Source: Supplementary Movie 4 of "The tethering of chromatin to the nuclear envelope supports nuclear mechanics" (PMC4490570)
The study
The authors examine nuclear mechanics in fission yeast (S. pombe), which lacks lamins. They image nuclei in living cells of strains missing one or more inner nuclear membrane proteins (Heh1, Heh2, Ima1) that contribute to tethering chromatin to the nuclear periphery, and test isolated nuclei with optical tweezers.

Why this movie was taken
It shows one nucleus of the ima1Δ single knockout, one of a set of movies covering wild type and the mutants. The nuclear envelope is marked by Cut11-GFP, a nuclear pore complex membrane protein; cells analysed were in G2. Right: three z-slices about the nuclear centre, 0.4 µm apart, in greyscale with the fitted contour in red; printed labels give the slice numbers, which differ between the first and last frames. Left: 3D rendering of the fitted contour, coloured by deformation size from 0 (dark blue) to 200 nm (dark red). Caption: one image every 2.5 s for 5 min, though the file has only about 86 frames; no clock is printed. Scale bar 1 µm (slices).

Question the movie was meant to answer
How does the shape of the nucleus behave over time in a cell lacking Ima1, and where and how large are any deformations?

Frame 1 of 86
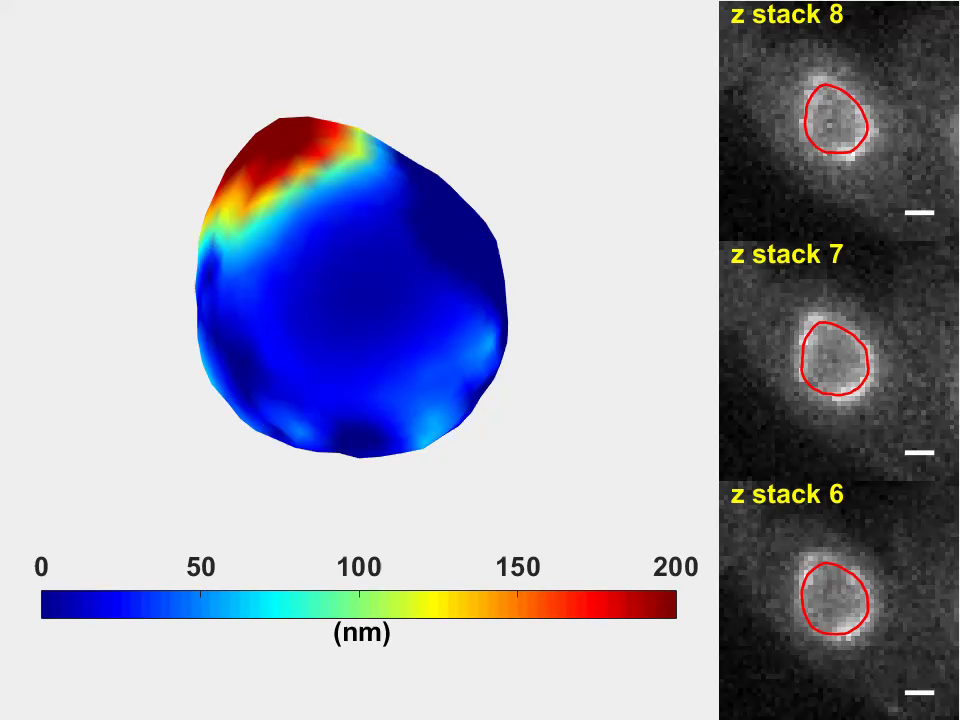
The system is the nucleus of a living G2 fission yeast cell, a double-membraned compartment about 2.5 µm across whose stiffness must come from something other than a lamina, since S. pombe has no lamins. From other work, inner nuclear membrane proteins such as Heh1, Heh2 and Ima1 help hold chromatin against the envelope, so the tethered chromatin can brace the membrane. Interphase microtubule bundles, attached to the envelope including at the spindle pole body, grow toward the cell tips and push back on the nucleus, which centres it but also loads it. Removing Ima1 asks whether losing one tether leaves the envelope too weakly supported to stay round.

At this moment the nucleus is already out of round, and the distortion is local. Cut11-GFP marks a closed pore-bearing rim that tapers into a blunt shoulder, where deformation reaches the 200 nm limit of the scale and may exceed it. Most of the remaining visible surface lies below about 50 nm, with a flattened flank beside the shoulder. The shoulder seems to point along the cell's long axis, as microtubule pushing would predict, but microtubules are unlabelled, so that cause is a guess. One time point cannot show whether the bulge is transient or fixed.

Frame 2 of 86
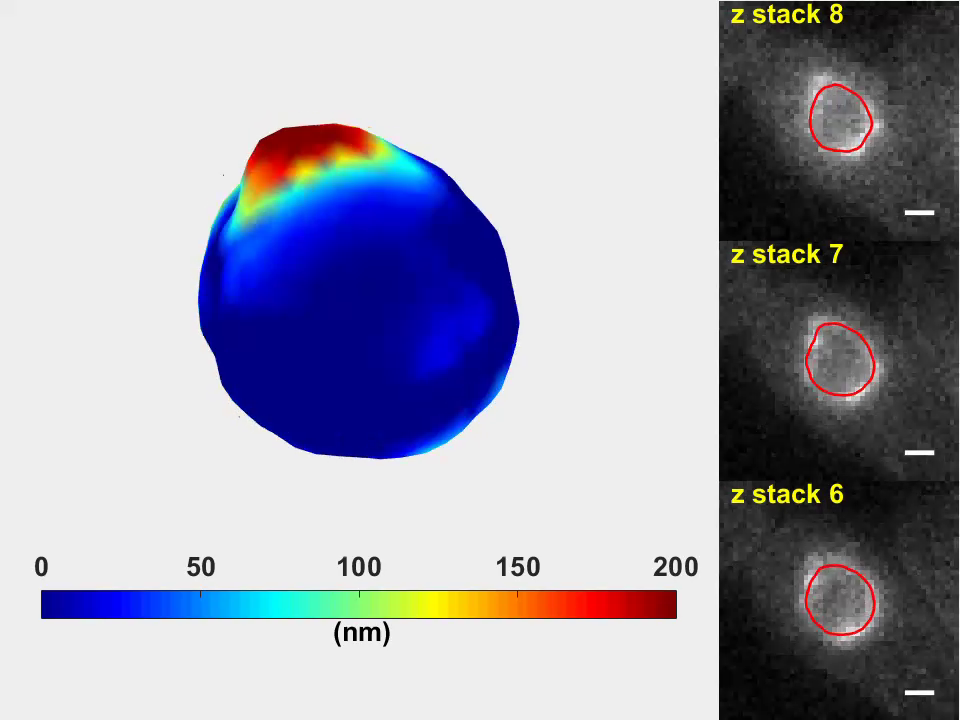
The nucleus keeps its one-sided bulge over these few seconds, while the envelope elsewhere relaxes closer to round. The deformed cap still reaches the 200 nm ceiling, but it is narrower and has a concave shoulder on one side, as if the load now falls on a smaller patch of membrane. The low swellings opposite it have mostly faded, leaving much of the visible surface below about 25 nm. The Cut11-marked contour shows the step best in the middle slice, yet it bulges at the same place by more than 100 nm in the slices above and below, so the protrusion runs through at least 0.8 µm of depth rather than being a small point.

A focused outward force, such as microtubules acting at an attachment site, would fit a steep local bulge better than a general rise in nuclear pressure, but this remains a guess. Weak local chromatin tethering could also contribute. The sharpening is only tentative: 200 nm is little more than one camera pixel, and dim Cut11 signal near the bulge could shift the fit between frames.

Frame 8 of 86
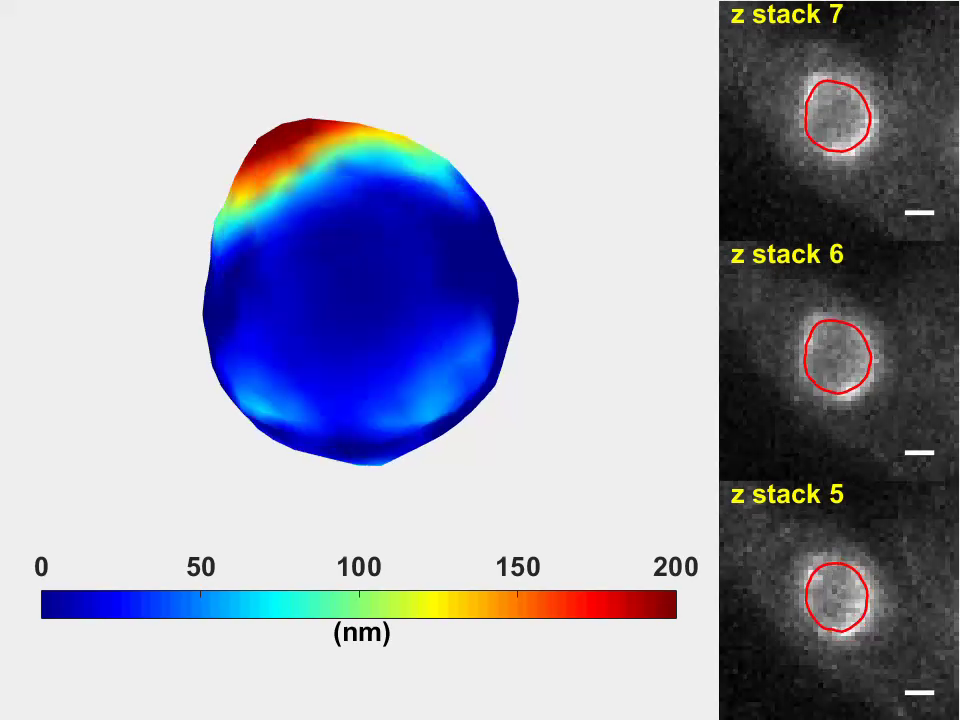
The ima1Δ nucleus holds its bulge on the same side for these roughly 15 to 20 s, so the distortion is not a membrane flicker that relaxes between images. The cap stays at or near the 200 nm limit throughout, but its width and slope vary from image to image. The concave shoulder beside it disappears almost at once, leaving a smoother taper, so the sharpening in my last note was not a lasting focusing of load.

A sustained force would fit this. In other work, a growing fission yeast microtubule stays in contact with a cell tip for about a minute (0.9 ± 0.4 min, PMC4154295), so this persistence is expected if microtubules are responsible, but a fixed weak patch of envelope would look the same so far.

Shallow swellings also show on the opposite side. A patch near 50 nm comes and goes first, then two patches of about 55 to 60 nm appear just as the central slice shifts from 7 to 6. The nucleus has probably drifted in depth by about 0.4 µm, and resampling could have added to the later ones, so I would not yet call them new deformations.

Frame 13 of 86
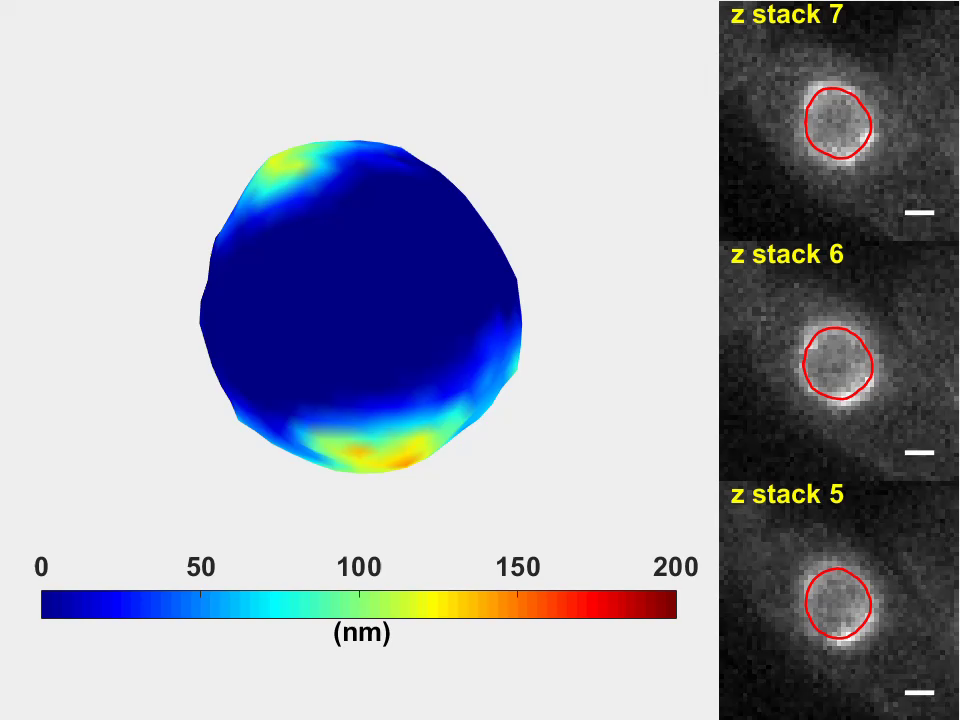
The ima1Δ nucleus now gives up most of its long-lived bulge. The cap stays near the 200 nm limit for several images, then falls to about 115 nm within roughly 5 to 7 s, leaving a small residual bump. This fast recovery suggests that the envelope springs back when load drops, and it weakens the idea of a permanently distended patch.

The opposite side starts to swell before the cap falls. It reaches about 80 and then 130 nm while the cap is still above 180 nm, climbs to about 155 nm as the cap drops, and then its peak moves to a neighbouring patch at about 140 nm. The slice numbers stay the same, so the slice change that made me doubt the earlier swellings cannot explain this growth.

For about one image both sides are strongly raised, near the two ends of the cell's faint long axis, so the nucleus may be briefly stretched along the cell, as microtubule pushes from both tips could do. Microtubules are unseen, so that remains a guess. The contour also moves about 0.2 µm away from the old bulge, but the surrounding cell and its neighbours move by nearly the same amount and before the collapse, so the nucleus itself has hardly moved.

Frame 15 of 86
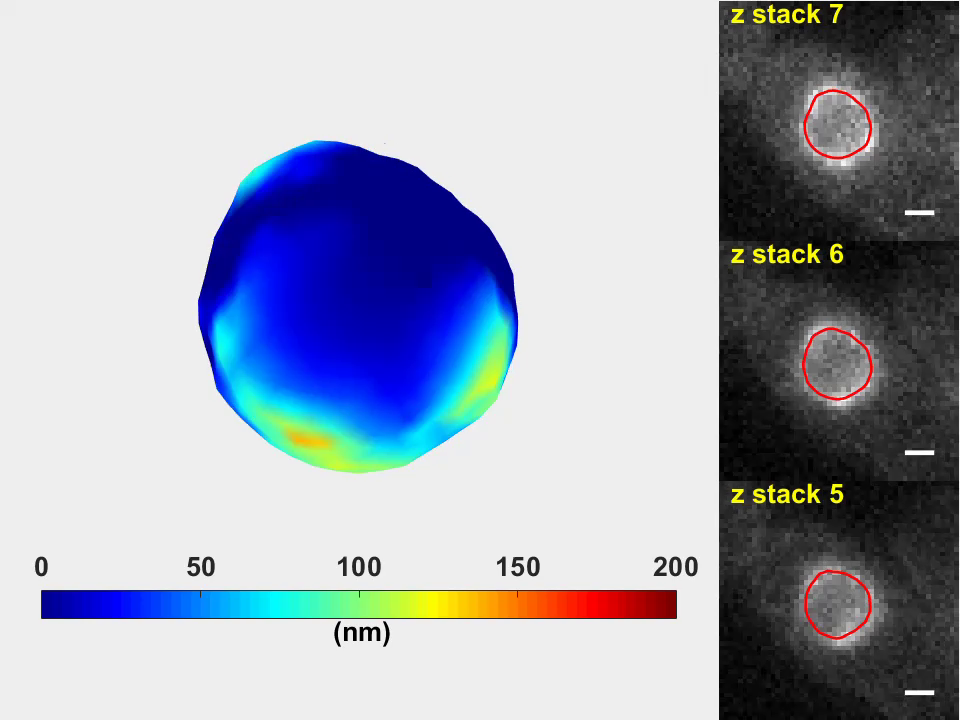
The ima1Δ nucleus continues to recover at its old bulge: the residual bump drops from about 115 nm to about 75 nm in roughly 5 to 7 s. This slower tail after the main collapse could be the last load coming off or viscous relaxation of the envelope and its tethered chromatin.

The opposite side remains distorted, mostly as a broad band whose highest point wanders. The flank facing the cell's far end rises to about 185 nm in a single image, the same place that had swollen to about 155 nm two images before. It then falls to about 115 nm while a patch on the other flank reaches about 135 nm. Two rises at one place make pure fitting noise less likely and would suit repeated brief pushes along the cell, although the higher peak is still only about one camera pixel. The band's breadth suggests more distributed load than the sustained focused push I proposed for the first bulge, although a small offset in the fit's reference shape could also produce one-sided swelling.

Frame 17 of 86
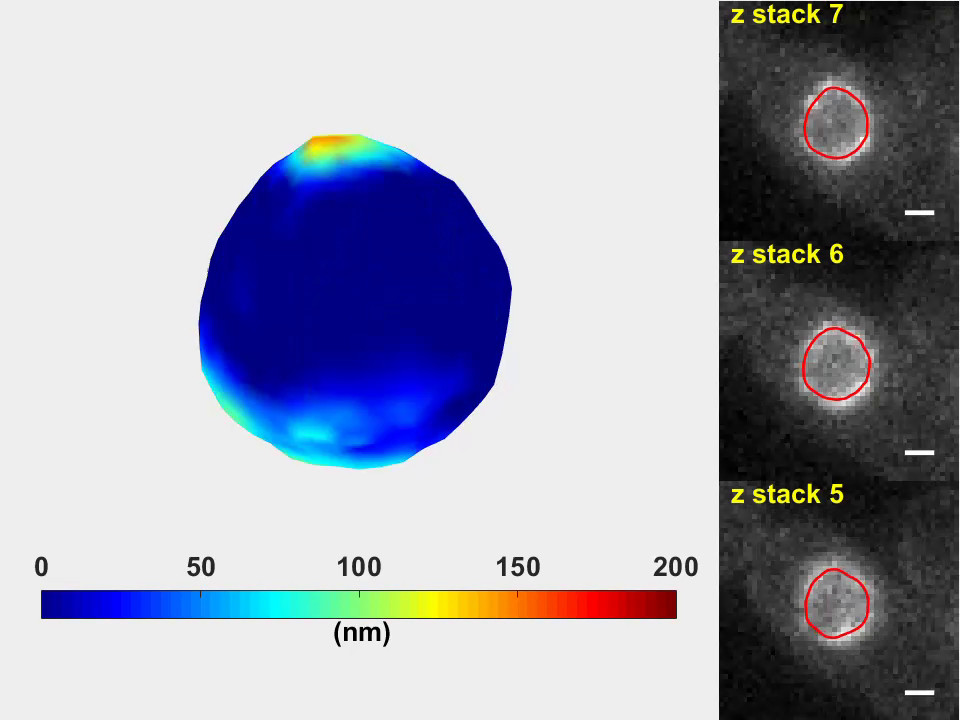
The ima1Δ nucleus starts to deform again near its old bulge, so the recovery I described as the last load coming off was only a pause. Within about 5 to 7 s, a broad rise of roughly 70 to 100 nm appears beside the residual bump, then narrows and steepens to about 145 nm. The Cut11-marked rim tapers toward it in the outer two slices, with slice numbers unchanged, so the new cap reflects a change in outline rather than resampling in depth.

The opposite band falls from about 140 nm to below 100 nm as the cap grows, reversing the earlier exchange. Renewed microtubule pushing at an attachment site near the old one could explain this, but a small shift in the fit's reference centre would also trade height between the two sides. The new cap sits slightly around the envelope from the residual bump, which argues against a weak patch fixed in place, unless the nucleus has rotated.

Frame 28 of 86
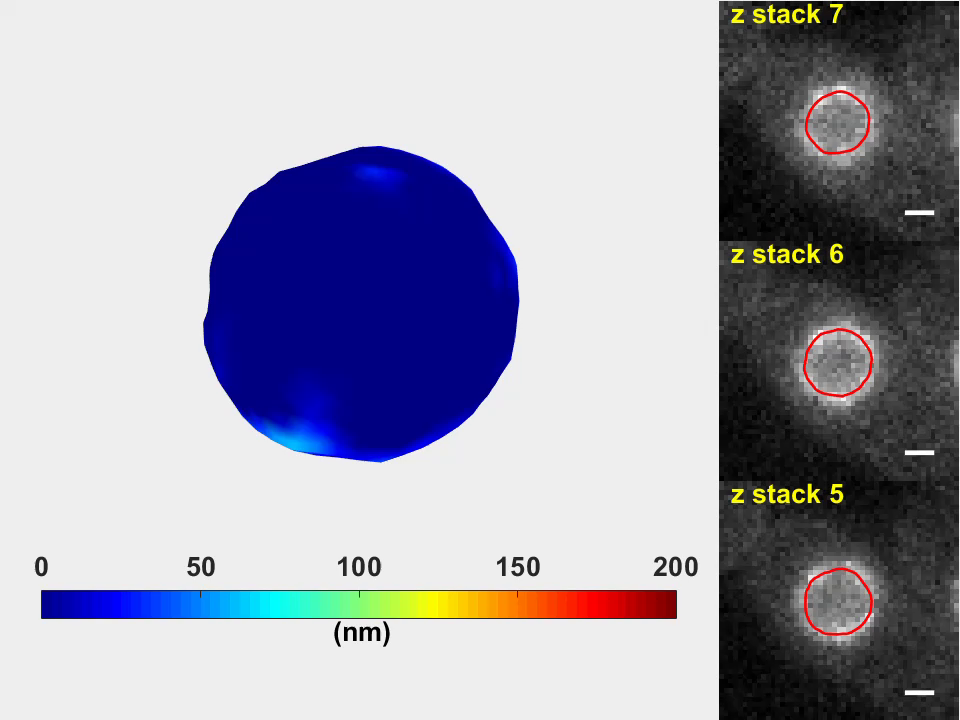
The ima1Δ nucleus loses most of its deformation over these roughly 30 to 40 s, so even without Ima1 its envelope can recover from large distortion. In the final image nearly all the visible surface lies below about 25 nm, with one patch of about 60 nm on the opposite side, and the Cut11-marked rim is close to circular. One image earlier a swelling of about 95 nm was still present, so the decline is secure but the roundness may be momentary. Heh1, Heh2 and membrane tension probably supply the restoring force.

The route is unsteady. The new cap falls from about 140 nm to about 40 nm within 5 to 7 s, returns at about 120 to 130 nm for two images, then fades, so it was not the start of another sustained push. The opposite side reaches about 110 to 120 nm while the cap is down, which fits either alternating load or a shifting fit centre. Later, opposite flanks reach about 70 to 85 nm together, which a centre shift alone would not readily produce.

Meanwhile the long axis of the outline turns by about 30°, from near the first bulge's direction toward across the cell. The uneven Cut11 pattern turns by only about 10° over much of this time, so the load seems to move around the envelope more than the nucleus rotates, though depth blur makes this tentative.

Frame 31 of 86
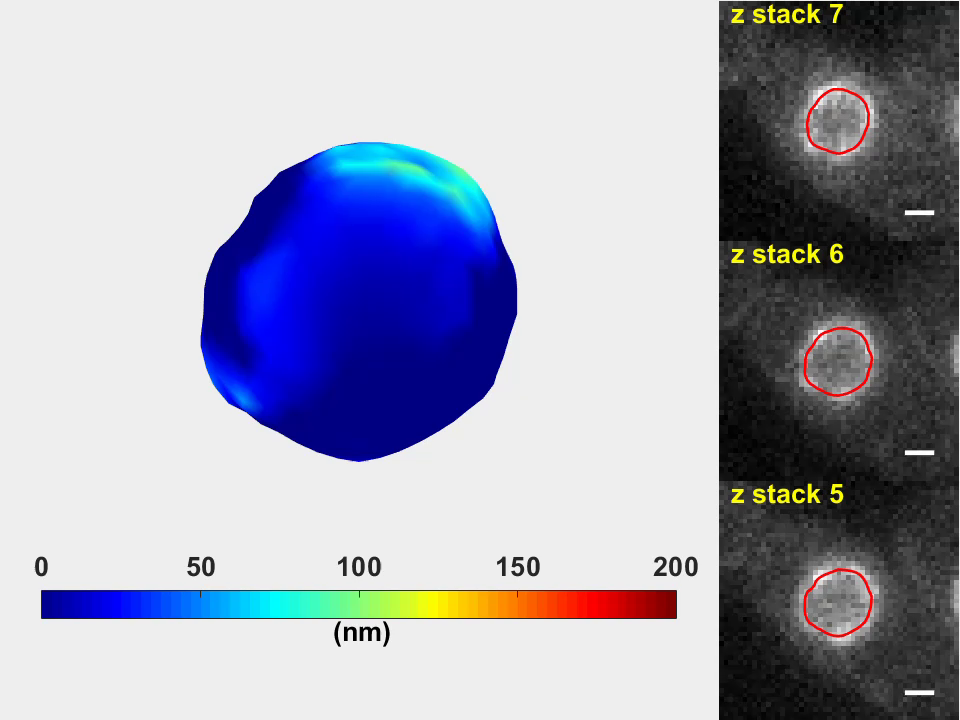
The ima1Δ nucleus does not stay round: within one image, about 2.5 to 3.5 s, it swells again to about 95 nm. The new crest lies about 40° around the envelope from the first bulge, closer to the cap that followed it, so this is not an exact return to the old site. The rise lasts for all three new images, so it is more than single-image flicker, but it is broader and less than half the height of the first bulge. Its crest moves a little further around, and the Cut11-marked rim becomes slightly angular there with the slice numbers unchanged.

The opposite flank rises to about 85 to 100 nm one image later, while the first side is still raised, then falls to about 50 to 60 nm. Simultaneous swelling again favours stretching along an oblique axis over a shifted fit centre, and the rim is about 8% longer than wide along that axis in all three slices. The faint cell outline places the axis across the cell, not along it. Opposed pushes on the cell tips would stretch the nucleus lengthwise, so they explain this shape less well than they do the first bulge. Side-on pressure or obliquely running microtubules are possible, but nothing here reports either.

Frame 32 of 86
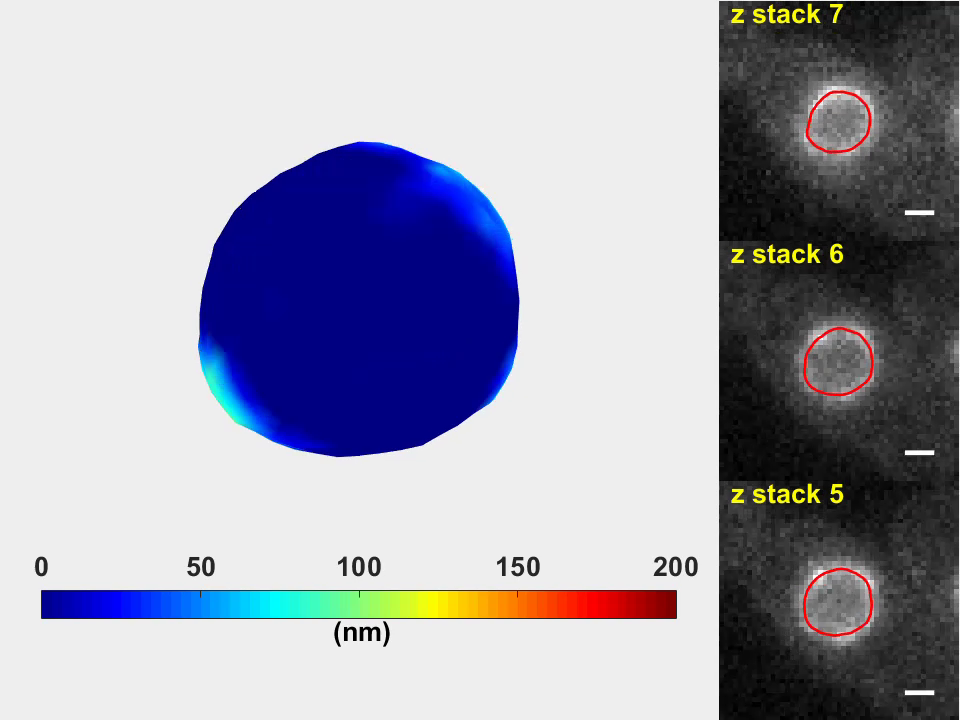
The ima1Δ nucleus lets most of its renewed swelling go within one image, about 2.5 to 3.5 s: the raised flank falls from about 90 to 110 nm to about 50 to 60 nm, and the surface between the two poles returns close to the reference shape. So this rise lasted only around 10 s and did not build into another sustained cap. The quick fall again suggests that the envelope recoils elastically without Ima1. What remains of the crest has slipped further around, to about 60° from the first bulge.

The opposite flank rises from about 50 to 65 nm to about 85 nm, and the Cut11-marked contour now comes to a corner there, most clearly in slice 7. Both flanks remain raised along the same oblique axis across the cell, and the outline is still about 10% longer than wide, which fits mild stretching. The exchange in height could equally include a small shift of the fit centre, and changes of 25 to 50 nm are no larger than earlier image-to-image flicker.

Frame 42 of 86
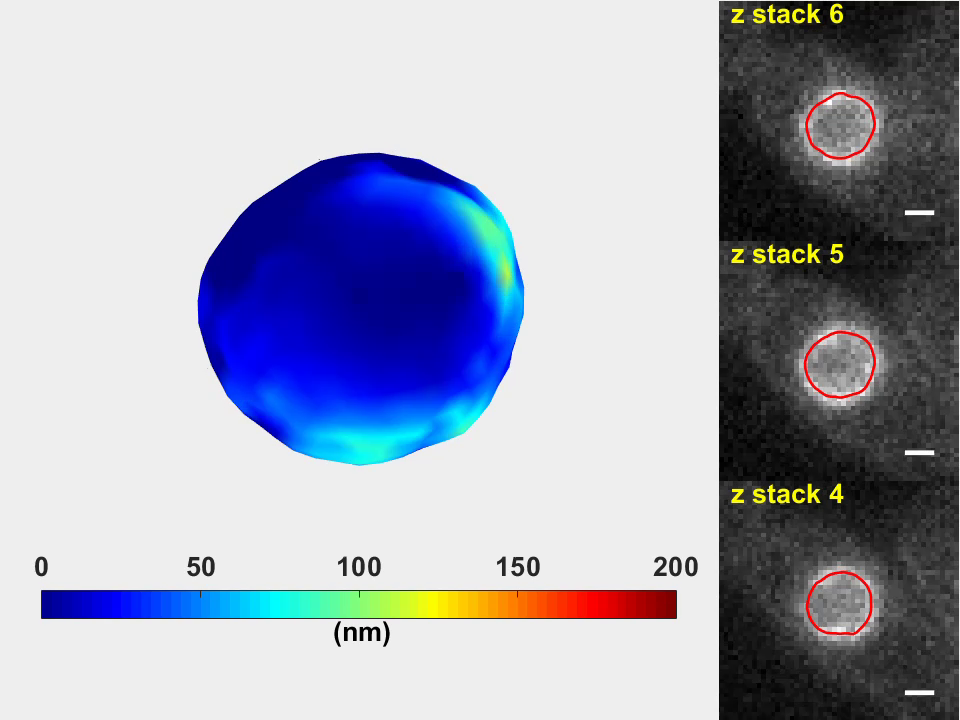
The ima1Δ nucleus keeps fluctuating without building another sustained bulge, and its main deformation moves further around the envelope. A rise of about 105 nm close to the first bulge's site fades within one image. The nucleus then shows swellings of about 80 nm at opposite flanks, with a flattened side between them, the clearest sign yet of mild stretching along the oblique axis.

Next, the flank facing the neighbouring cell rises. A broad swelling of about 95 nm spreads over that side, then steepens to about 150 nm, roughly 70° from the first bulge, just as the central slice changes from 6 to 5. The rise began before the slice change, so depth drift could exaggerate that peak but not create it. The flank drops to about 80 nm one image later and returns to about 105 to 120 nm without a further slice change, with its crest now about 100° from the first bulge. A broad band of about 80 nm appears on a neighbouring flank in that last image.

Throughout, the Cut11-marked outline stays about 5 to 10% longer than wide, with its axis across the cell turning only slightly. Heights flicker from image to image, but the stretch and the slow migration of the crest persist. A moving attachment site, changing load or nuclear rotation could do this.

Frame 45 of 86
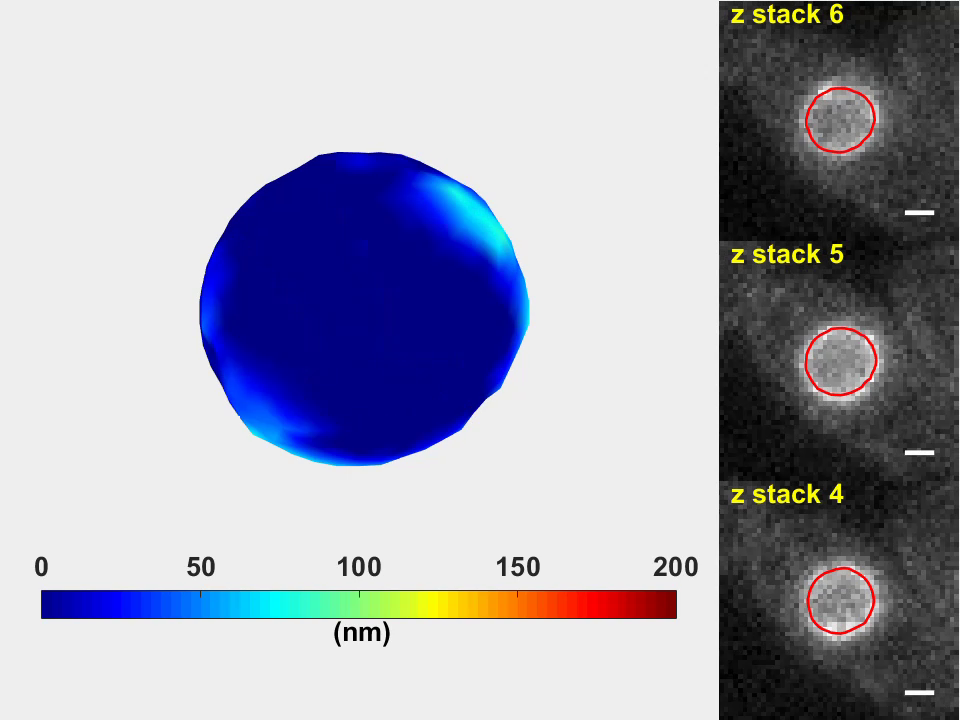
The ima1Δ nucleus relaxes again and its surface returns to the two-poled shape seen earlier. The flank facing the neighbouring cell drops from about 105 to 120 nm to about 75 nm within one image, and the band on the neighbouring flank fades at the same time, so that band was only a brief departure.

The far flank then rises to about 85 nm while the flank facing the neighbouring cell sits near 40 nm. One image later the balance reverses, to about 55 and 80 nm, and most of the remaining surface lies close to the reference shape. Slice numbers stay the same, so no reassignment of depth explains this. Both poles staying raised along one oblique axis fits the mild elongation of the rim across the cell, which continues, while the exchange in height could be a shifting fit centre. These changes are no larger than earlier flicker, and no sustained bulge forms.

